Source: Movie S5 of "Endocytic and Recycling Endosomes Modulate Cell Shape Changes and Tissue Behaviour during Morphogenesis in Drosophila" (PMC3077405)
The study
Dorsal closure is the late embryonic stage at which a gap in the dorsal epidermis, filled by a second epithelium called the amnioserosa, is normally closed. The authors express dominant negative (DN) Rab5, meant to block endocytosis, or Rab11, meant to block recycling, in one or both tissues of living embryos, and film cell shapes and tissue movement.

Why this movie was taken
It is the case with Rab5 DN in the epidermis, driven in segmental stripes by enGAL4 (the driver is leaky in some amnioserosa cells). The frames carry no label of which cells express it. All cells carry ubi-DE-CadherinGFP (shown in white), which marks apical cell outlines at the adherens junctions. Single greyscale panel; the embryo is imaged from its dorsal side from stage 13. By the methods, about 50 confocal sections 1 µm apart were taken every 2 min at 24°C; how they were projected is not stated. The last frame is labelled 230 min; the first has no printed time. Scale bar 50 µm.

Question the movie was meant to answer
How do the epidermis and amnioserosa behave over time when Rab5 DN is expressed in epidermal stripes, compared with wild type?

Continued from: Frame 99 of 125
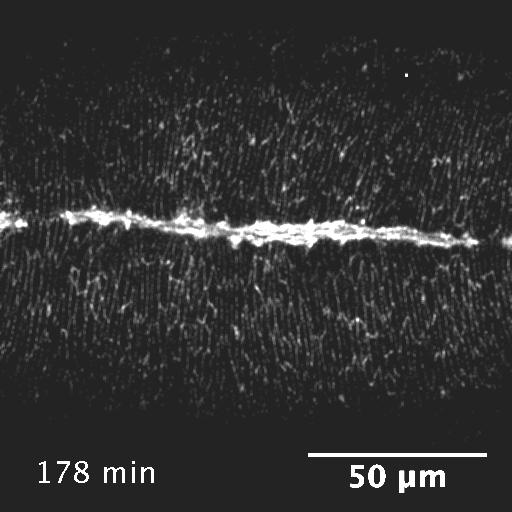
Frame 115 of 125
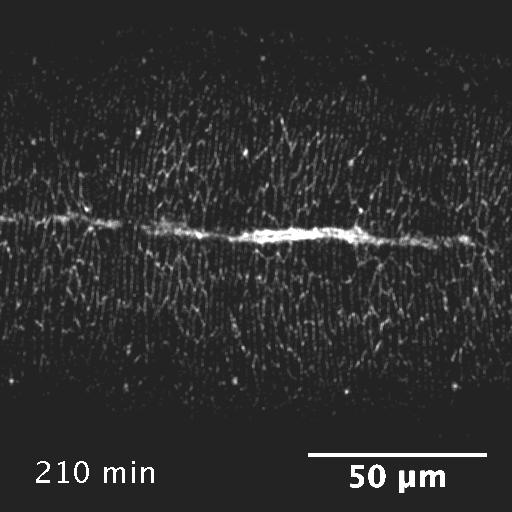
The epidermis is now turning from closure to seam maturation, as cadherin-rich amnioserosa remnants thin and break up. The bands beyond the central pocket dim gradually, and from about 194 to 200 min one splits, leaving a roughly 5 µm stretch with only faint cadherin. The flanks stay apposed there, so amnioserosa apices have probably left the surface and ordinary epidermal contacts remain.

The central pocket narrows from about 7 to 4–5 µm, with both margins approaching, but stays near 40 µm long. It is therefore thinning side to side rather than being zipped in from its ends, far more slowly than the collapse at 150–156 min. Its packed cadherin probably marks the last amnioserosa cells. A wild-type embryo in this study also keeps a bright central seam for 40 min or more after its opening has become a slit, so persistence alone does not point to leaky Rab5 DN.

Epidermal outlines become clearer. Most cells stay narrow and aligned, while repeated patches look wider and zigzagged, with outlines converging on the seam in places. Rab5 DN could impair elongation there, but the flanks remain continuous.

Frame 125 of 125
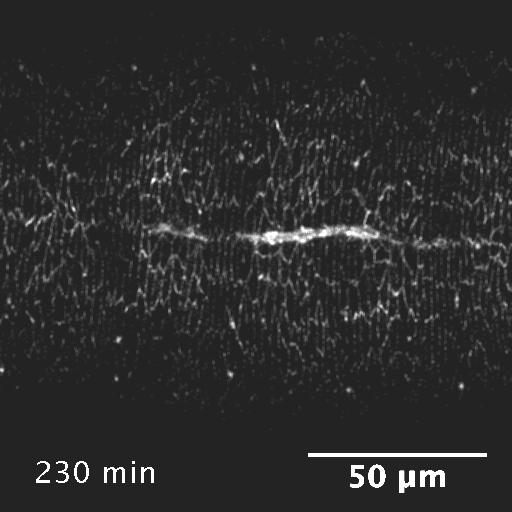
The epidermis is finishing its seam, and cell shape now differs clearly between repeated regions of the flanks. At about 216 to 220 min, the cadherin bridge beside the central pocket clears. It leaves an 8 µm stretch where narrow cells from both sides meet without a visible hole. The remnant toward one end also largely fades by 230 min, probably as amnioserosa apices leave the surface. The central remnant dims and thins but stays about 40 µm long, so apical clearance is incomplete.

Wider cells with zigzag or rounded outlines form patches roughly 30 µm apart, separated by straight, narrow cells. They match loosely across the midline, most clearly near 220 min. In a wild-type flank from this study, followed until its opening closes out of view, narrow aligned cells prevail with only scattered kinks. The pattern fits engrailed stripes and strengthens the case that Rab5 DN impairs elongation or junction straightening there, perhaps by slowing cadherin removal, though expression remains unmarked and that control ends before a comparable late seam stage. The wider cells stay attached and the flanks still join, so putative Rab5 DN disturbs cell shape without visibly preventing closure.

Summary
Dorsal closure joins two coupled epithelia: amnioserosa cells constrict and pull, while the epidermal flanks advance, meet at the ends and seal. From the start to about 48 min, amnioserosa cells pulsed over roughly 4–10 minutes, trading area with neighbours and crumpling and straightening their cadherin junctions. The epidermal margin crept dorsally, but until about 14 min the amnioserosa moved with it and kept its total apical area; net contraction became clear only from about 26 min. By about 72 min, marginal amnioserosa cells were shrinking with less recovery and the margin was bowing into one side of an eye shape. By about 108 min the flanks were converging at both ends. The opening then narrowed from about 40 µm (114 min) to 19 µm (142 min) and 9 µm (160 min); embryo rolling contributed to the apparent movement but cannot explain it all. Actomyosin contraction and zippering probably drove this, though neither myosin nor fusion was labelled. From about 166 min, cadherin-rich amnioserosa remnants separated and faded. At 230 min the epidermis looked continuous, with one dense remnant and patches of wider, irregular cells.

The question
The movie largely answers this. With Rab5 DN in epidermal stripes, the flanks advance without a visible gap and come together, with closure nearly complete (frames 67, 81, 90 and 125). The amnioserosa pulses, contracts and largely disappears from the surface (frames 7–34 and 67–99). Its outlines do not become more ruffled as it contracts, unlike amnioserosa that itself expresses Rab5 DN (PMC6291457), so leaky expression has no obvious effect. Late narrowing is not slower than in wild type: the opening goes from about 37 to 17 µm in roughly 32 min here and 36 min in one wild-type movie of this study, although rolling inflates the rate here and each case is a single embryo. The likely epidermal defect is local: wider, zigzag-outlined cells form repeated patches between straight, narrow cells, clearest in frames 115–125. The wild-type flank in this study shows mostly narrow, aligned cells, but is not followed to this late stage. Expression is unmarked, so the match to engrailed stripes is inferred. The speckled patches of the early flank are not evidence for it, since wild type shows similar ones.

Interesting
1. One tiny amnioserosa apex collapsed to a bright cadherin point by 120 min; its neighbours formed a rosette and it had not reopened by 134 min. This suggests early delamination or permanent constriction. Confidence is moderate for lasting apex loss, low for cell exit. A membrane marker imaged in depth, with a caspase reporter, would test it.

2. The last central remnant thinned from about 9 to 4–5 µm between 160 and 210 min while staying about 40 µm long, as the seam beside it cleared in segments. A wild-type seam also stays bright centrally for 40 min or more, so this is probably normal late amnioserosa removal rather than an effect of leaky Rab5 DN. Confidence is high for the pattern, low for the cause. A marker of amnioserosa cells imaged in depth would test it.

3. Wide, zigzag epidermal cells were already present in places by 178 min and became clearer afterwards, loosely matched across the midline. Blocked endocytosis might leave excess junction that shows once tension changes, although better visibility could contribute. Confidence is moderate for the pattern, low for the mechanism. Marked expression, laser cuts and cadherin turnover measurements would test it.

